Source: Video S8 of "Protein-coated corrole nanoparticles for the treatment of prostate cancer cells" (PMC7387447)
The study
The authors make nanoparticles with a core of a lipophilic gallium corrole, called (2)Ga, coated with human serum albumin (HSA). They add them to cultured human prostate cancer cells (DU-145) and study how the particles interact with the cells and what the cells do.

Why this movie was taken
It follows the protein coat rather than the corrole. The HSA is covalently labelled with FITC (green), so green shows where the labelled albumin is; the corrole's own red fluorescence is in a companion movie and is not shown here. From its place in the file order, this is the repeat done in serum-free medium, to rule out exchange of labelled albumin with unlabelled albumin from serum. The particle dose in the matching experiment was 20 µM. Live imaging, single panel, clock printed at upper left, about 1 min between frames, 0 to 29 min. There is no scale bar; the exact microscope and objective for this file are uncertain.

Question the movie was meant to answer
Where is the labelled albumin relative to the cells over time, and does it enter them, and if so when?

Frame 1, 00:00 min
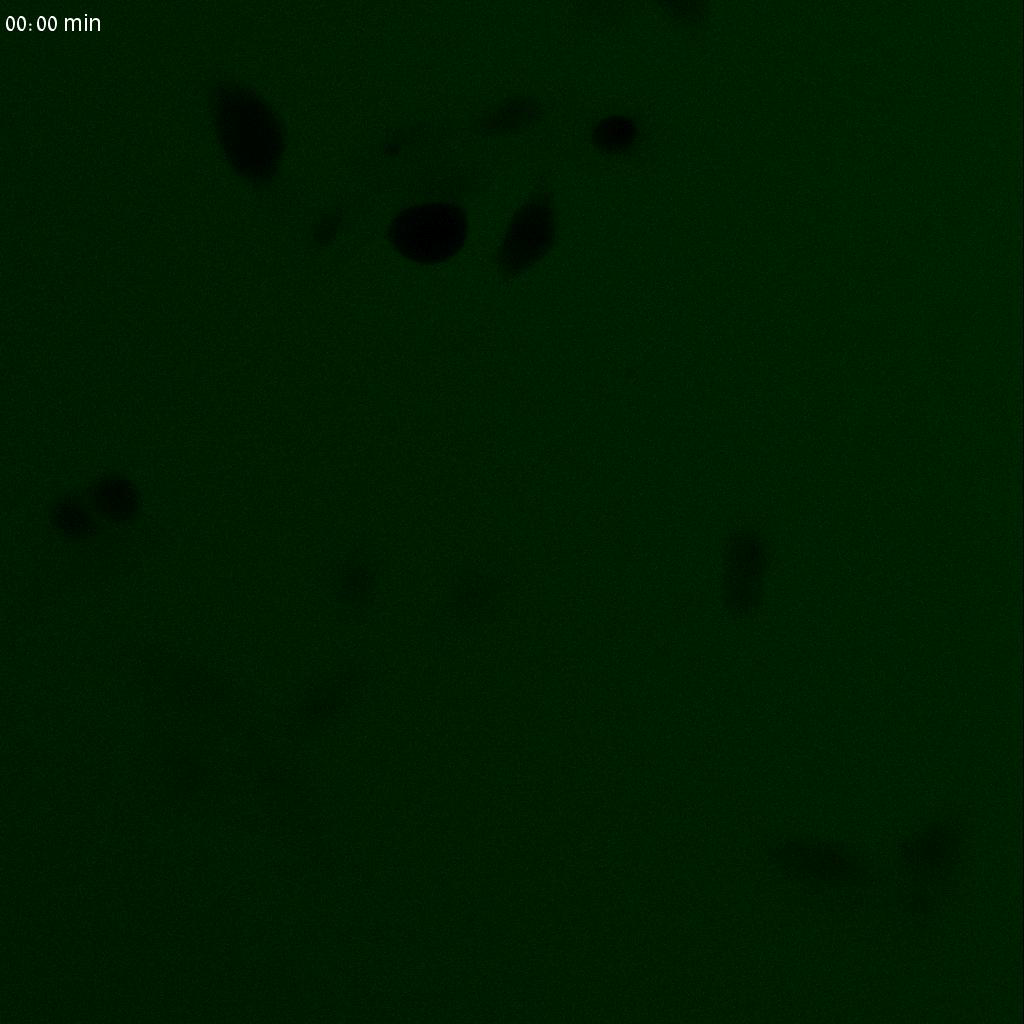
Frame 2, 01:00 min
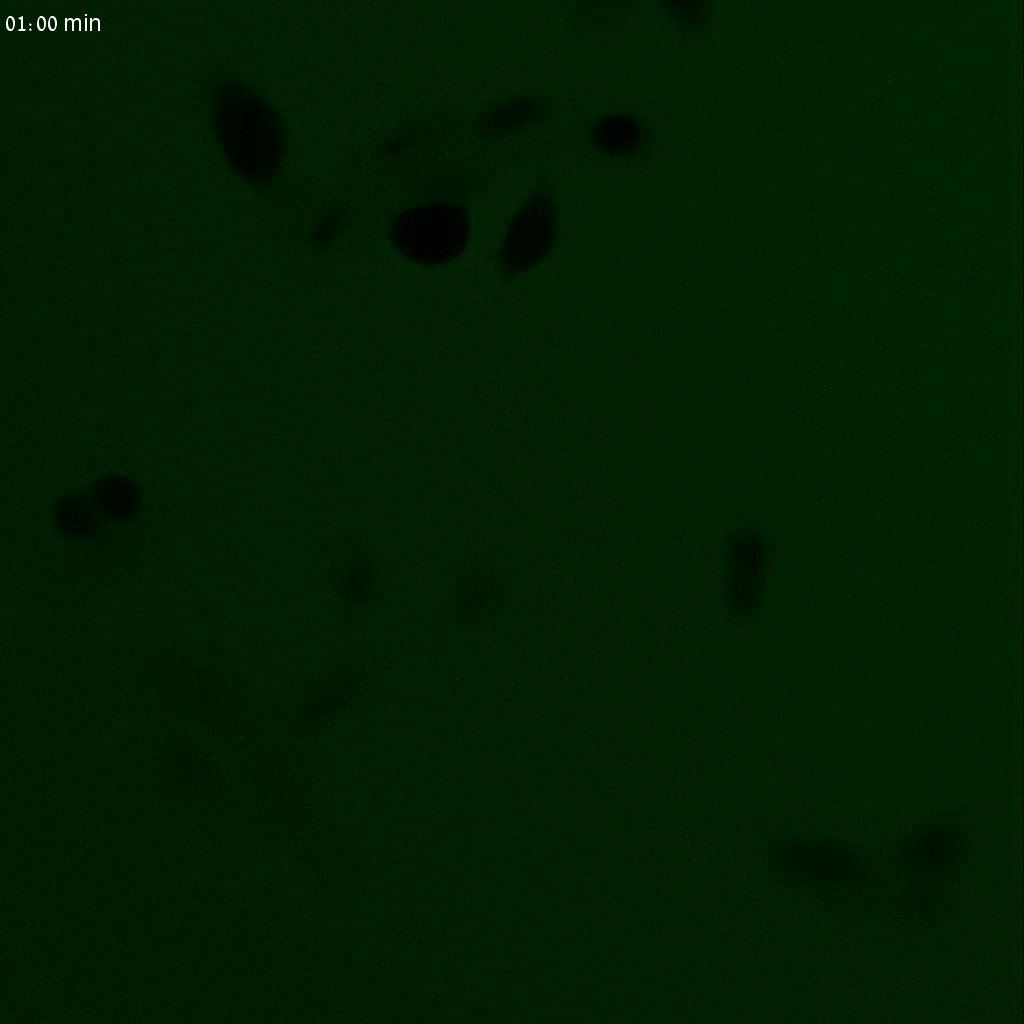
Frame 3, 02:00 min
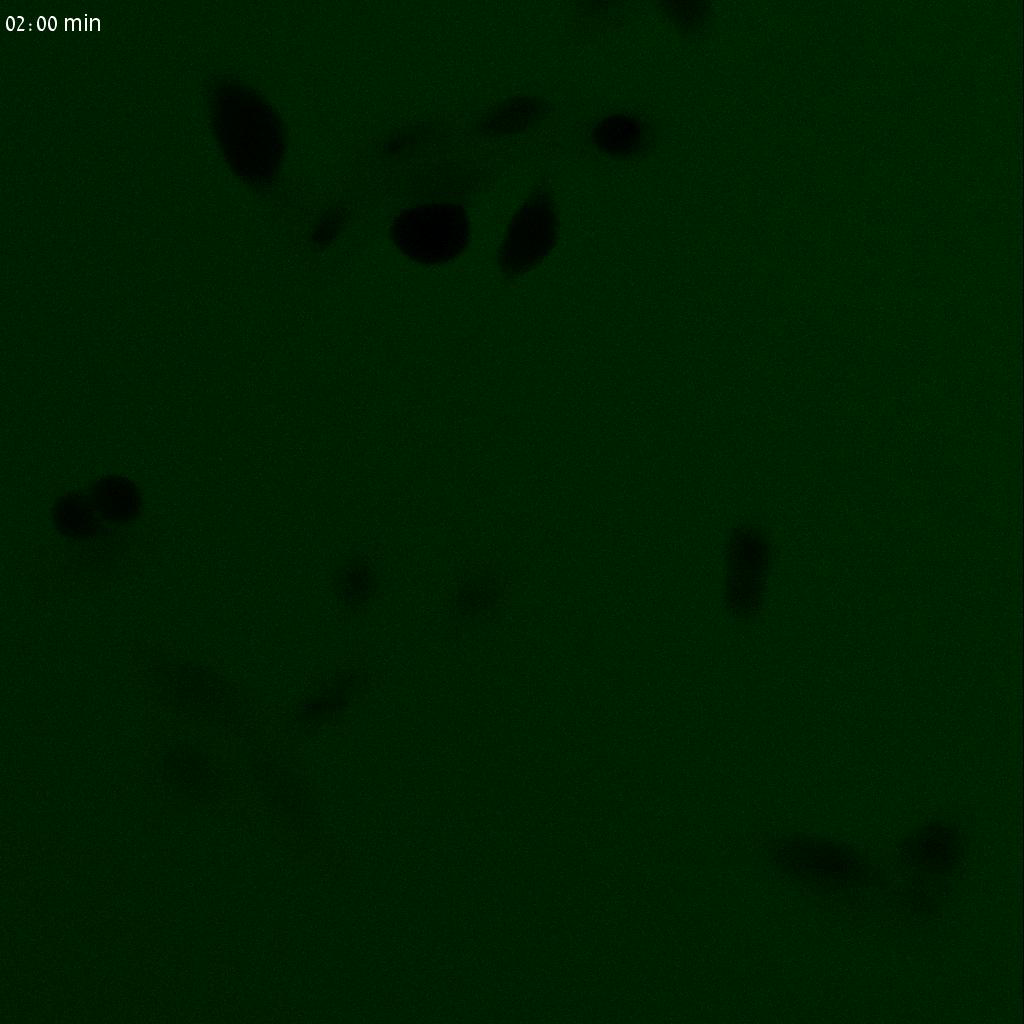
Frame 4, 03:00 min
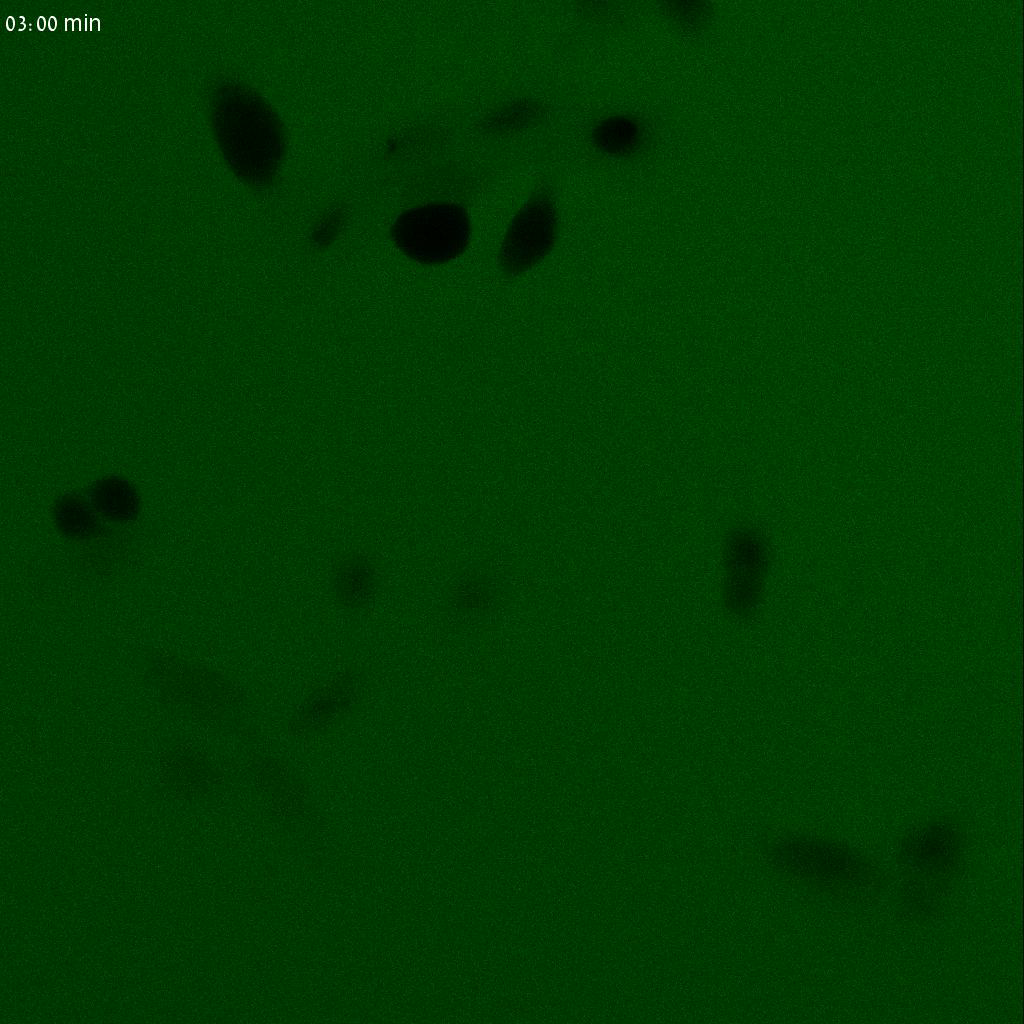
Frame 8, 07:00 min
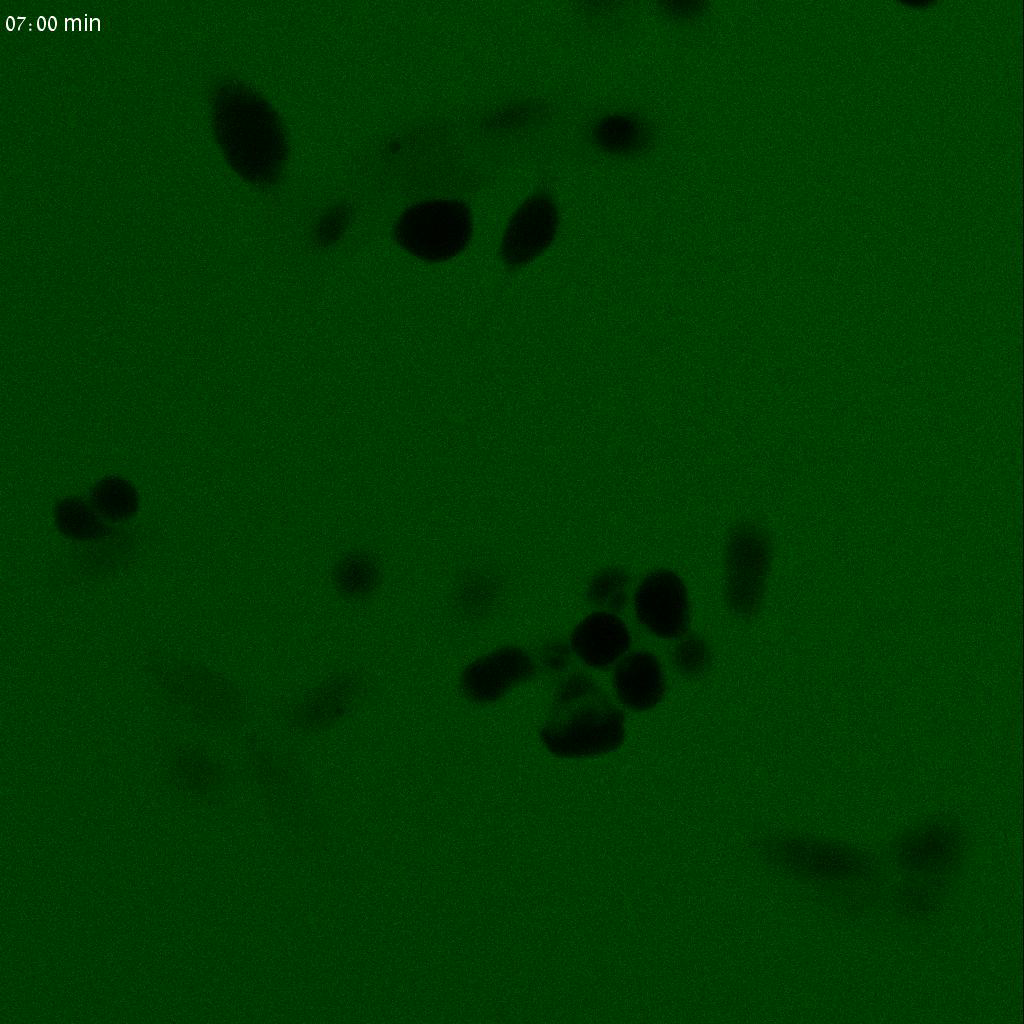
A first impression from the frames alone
Cargo enters without any visible albumin rim or internal share of the coat for 20 minutes. Frames: cells stay dark with no rim while, per the notes, corrole in the same cells spreads through the cytoplasm within about five minutes. Inference: lipophilic corrole may transfer from particle to membrane and leave albumin outside. Acid-dimmed FITC and bright medium limit sensitivity to weak endocytosis.

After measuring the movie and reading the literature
Drug enters cells; its albumin label stays outside
In the two cells that could be measured closely, red corrole first lined and then filled the cell within about five minutes while green-labelled albumin stayed outside for about 20 minutes, which the authors already report, but the movie cannot show what the thin albumin coat of the particles does because bright albumin in the medium swamps it.

No test of mechanism could be run, and only a few cells were in focus from the start. Within that limit the first reader's observation holds. The companion movie shows corrole in the same field. In 2 of 2 cells profiled in both channels, corrole forms a ring at 1 to 2 minutes and fills the cell by 5 minutes. In both, albumin shows no sustained rise: one stays at 0.04 to 0.13 of medium, the other falls from 0.20 to 0.10 with a peak of 0.29. Across 13 cells the albumin minimum fell by frame 20 in 11 and rose by 0.02 in 2, while the same measure caught sudden filling later. One independent pair, in serum, shows the same order.

Several results narrow it. Seven of the 12 cells present at the start were not dark, at 0.52 to 0.84 of medium, and in 6 of 13 green and red move in opposition as focus drift would give, so their timing cannot be trusted. The edge was not wholly free of albumin: foci on one cell pair reached 1.23 of medium at frame 17, with corrole at the same point, and returned at frame 22, but were near noise in between. Floating particles could explain them. A synthetic rim of 40% of medium brightness, tried on one cell, gave no overshoot, so an unseen rim is weak evidence.

The inference, that corrole passes into the membrane and leaves albumin outside, is the authors' own conclusion from this experiment, and Fig. 6b plots the in-serum version, although a few bright albumin objects appear there at 5 minutes. Ring-then-fill and the inhibitor data favour transfer. The surface-only signal at 4 C does not discriminate, since endocytosis predicts it too. Slow release into solvent and poor entry of the metal-free analogue count against simple partitioning. I put transfer as the main early route at 60%, with intact-particle endocytosis at 20%.

The coat itself is untested. From the composition of another lot and geometry I infer that about 1% or less of the albumin sits on particles, so the green is mostly free albumin. The movie separates corrole from bulk albumin, not cargo from coat. The nearest other paper, in PC3 cells with polymer particles, already argues for contact transfer with two dyes. Fig. 5 and the supplementary figure images were not opened and no calls remain. The biology is in the source paper; only the two detection caveats are added.

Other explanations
(a) Coat binds or enters in amounts too small to see (free-albumin glare, edge blur, acid-dimmed FITC, possible quenching by corrole): not excluded; the foci on 1 cell pair fit it but so do stuck floating particles. 50% that some albumin is surface-bound before 20 min. (b) Endocytosis of intact particles carries most early corrole: 20%; for, the 4 C result is compatible; against, ring then diffuse fill within 5 min, and the inhibitors. (c) Monomeric albumin-corrole rather than particles is a major source: 40%, compatible with the main explanation; the supernatant fraction also enters. (d) Corrole fluoresces more in membrane, so red overstates transfer: 60%, does not remove entry. (e) Focus drift sets the apparent timing in flat cells: supported in 6 of 13 cells (r -0.78 to -0.86); not in A, B or F.

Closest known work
PMC7387447 (source, opened): same observation and same interpretation. Nearest other paper: PMC4355425 (opened, passages): PC3 prostate cells, Nile Red in PBCA particles stains whole cells in minutes, a second dye in the same particles is much slower, inhibitors do not reduce uptake, contact-mediated transfer concluded; differs in polymer, dyes and no albumin coat. PMC6381154 (opened, passages): earlier corrole/albumin particles in DU-145, suggested to favour endocytosis; no coat-versus-cargo movie in passages read. PMC5699187, PMC3133998: search results only. Left as new: no biology; only the caveats that a rim of 40% of medium could be missed and that the green is probably mostly free albumin.

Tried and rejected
A check per-cell table discarded (coordinates offset by the label height; redone). DoG spot counts rejected: they rise with cell edge texture (3 at frame 1, 60 at frame 20, outside 0-2), so they neither prove nor exclude bound albumin. A check profiles of A at frames 17 and 22 and F at frames 7, 14, 17, 20 and 22 had merged or enlarged masks and are not used; the frame 17 spike-in used such a mask. No interior detection limit was obtained: the interior spike printed only the baseline. The empty-window value for frame 23 was cut from the output, so 1.33 there has no control. MOESM23/24 counts include shading objects (36 corrole-bright and 14 albumin-bright at frame 1).
Corrected from the first draft: the 4 C result is no longer counted as support; the lower-left cell range was misstated (G, H and I span 0.44-0.92 in frames 1-13).

